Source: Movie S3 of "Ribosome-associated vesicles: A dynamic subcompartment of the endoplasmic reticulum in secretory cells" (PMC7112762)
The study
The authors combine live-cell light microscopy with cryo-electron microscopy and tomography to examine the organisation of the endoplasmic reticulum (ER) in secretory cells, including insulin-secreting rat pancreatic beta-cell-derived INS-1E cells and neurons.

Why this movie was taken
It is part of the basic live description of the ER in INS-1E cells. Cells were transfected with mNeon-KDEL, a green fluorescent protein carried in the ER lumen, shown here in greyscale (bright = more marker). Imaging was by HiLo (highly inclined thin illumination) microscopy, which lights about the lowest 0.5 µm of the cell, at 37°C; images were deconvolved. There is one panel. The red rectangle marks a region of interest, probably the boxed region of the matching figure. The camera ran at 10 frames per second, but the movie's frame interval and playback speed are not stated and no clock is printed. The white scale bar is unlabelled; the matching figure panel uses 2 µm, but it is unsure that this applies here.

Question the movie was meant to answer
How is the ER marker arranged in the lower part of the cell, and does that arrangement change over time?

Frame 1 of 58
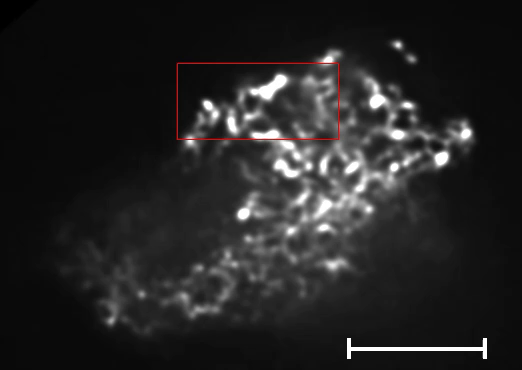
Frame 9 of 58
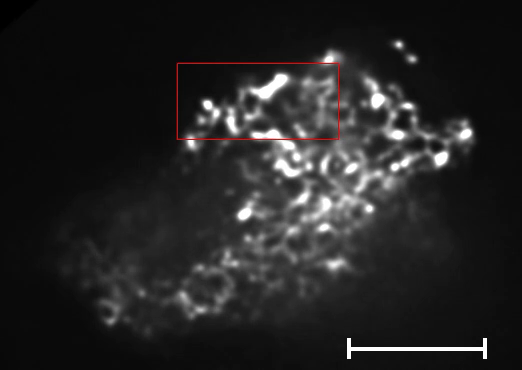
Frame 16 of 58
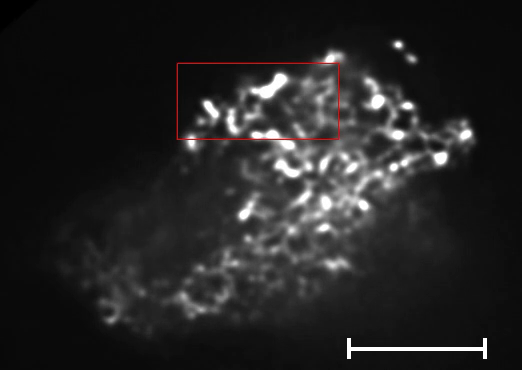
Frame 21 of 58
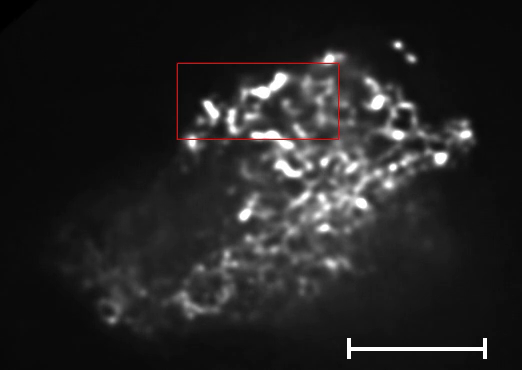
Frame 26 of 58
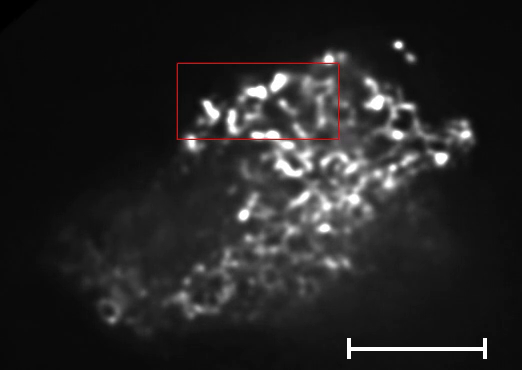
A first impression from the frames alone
Much ER lumen marker sits in discrete round or rod-like bodies as well as in tubules. In every frame, bright compact bodies with dark surrounds coexist with dimmer fine tubules, and some have no visible connection. Most large bodies outlast the movie while small ones move or reshape. This could be a punctate or vesicular ER subcompartment specific to secretory cells, dilated parts of a continuous network, or cargo-rich pockets. The separateness is inferred; the uneven marker is seen.

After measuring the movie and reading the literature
Bright ER beads, few clearly separate
In one insulin-secreting cell, a marker filling the endoplasmic reticulum gathers in bright beads and rods as well as thin tubes; few are clearly separate in the image, whether they are truly joined was not tested, and the source paper already reports the beads.

Whether these bright bodies are separate compartments cannot be settled here. The needed tests are bleaching between bodies and tubules, or electron microscopy of these same bodies. Neither can be run on this movie, and a word search of the source paper found no bleaching test.

What is seen, in one cell: a marker filling the endoplasmic reticulum (ER) is plainly uneven. Between 24 and 32 compact bodies appear in each of eight sampled frames, mostly elongated rather than round; about half of their pixels are clipped. Drift and bleaching do not explain them.

Few look isolated. Only 2-6 of 87-95 peaks per frame are clearly cut off, including two dots outside the cell margin that show the measure can detect isolation. Simulated separate beads with the width of those dots would leave about half their peaks cut off (45/86 and 49/83), against 4/93 and 6/95 in the real frames. So some signal lies between bodies beyond simple blur. It could be connecting tubules, unrelated tubules passing by, or haze.

Several results count against a joined network. Joining disappears at a high display threshold. In the STED stack, the share of compact bodies belonging to a large 3D structure falls from 57/69 to 93/157 as the threshold rises, and many isolated components exist. The paper's vesicles reach about a micrometre and can touch one another, so clusters of true vesicles could look joined. I therefore put a mostly connected ER with wide parts at about 60%, and mostly vesicles at about 30%.

The movie is a 5.7-second stretch of Movie S2, so the 23/26 bodies that last through it say little; over a minute, 11/26 sites remain occupied. One bead leaves a body, crosses a gap and, in S2, merges with a rod. That is one event. Independent repeats are limited: neuronal beads in S4 are clear, while S1 is mostly reticular.

The source paper already reports the finding. It describes puncta beside a reticulum, cites this movie, traces this bead in Fig 1C-E, shows other ER reporters and identifies ribosome-associated vesicles by cryo-tomography. It also admits that light microscopy may confuse puncta with tubules. Earlier papers found uneven lumen marker along tubules and a continuous neuronal lumen by bleaching.

A small caution for Fig 1E: the bead enters a saturated body and a brighter one emerges. Calling them one vesicle is an inference, though depth may explain the brightness. Overall: real, already published, and of low new interest.

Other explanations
1. Discrete ribosome-associated vesicles, single or clustered (authors' reading). For: cryo-CLEM puts calreticulin-EYFP in isolated RAVs, 89% KDEL/Sec61beta colocalization, puncta 0.43 +/- 0.07 um, n=33; RAV size range and clusters. Against for most bodies here: elongated shapes and bridges beyond the bead null; no bleaching test. About 30% for most bodies; at least some mobile puncta being vesicles, about 60%.
2. Cargo-rich or condensate-like lumen. For: mutant proinsulin condensates exist in ER. Against: no cargo marker here; BiP and calreticulin reporters show puncta too. About 5%.
3. Over-expression, deconvolution or display as sole cause. For: transient transfection and Richardson-Lucy deconvolution, clipping. Against: smooth motion and merging, other reporters and neurons, RAVs in untransfected cells. About 5%; exaggerated contrast is likely. Low- versus high-expression comparison is not available.
4. Secretory granules. Against: chromogranin marks granules, not RAVs, by cryo-CLEM. Below 3%; not co-imaged in this cell.

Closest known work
Nearest: PMC7112762 (opened): same movie, cell and claim; nothing about uneven or punctate marker is left as new. Left over here are only a bridge measurement on one cell and the clip's 5.7 s length.
PMC6742417 (opened): lumenal ERmoxGFP blobs along peripheral tubules by STED, set by RTN4a and CLIMP-63. Same: uneven lumen marker. Differs: HT-1080 and COS-7 cells, fine blobs not readily seen by confocal.
PMC2248189 (opened): KDEL reporter in neurons; FLIP at one region removed all fluorescence. Same: lumen marker and the missing test. Differs: neurons.
PMC8486381 (opened): Akita proinsulin puncta exchange as fast as the network. Same: bright mobile bodies. Differs: mutant cargo, bleaching done in U2OS-type experiments under MRT68921.

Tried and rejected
Drift, bleaching, repeated frames as cause: rejected. Blur of separate round beads as the sole cause of bridges: rejected in 2/2 frames, but rods and haze were not modelled. Lifetime as evidence of stable organelles: rejected, 5.7 s only. Separateness from gaps, and continuity from STED: both rejected as decisive because both change with threshold; at STED threshold 12, 45 compact isolated components remain, 7 with peak over 40. Bead brightening as proof of mixing: rejected, clipping and depth.

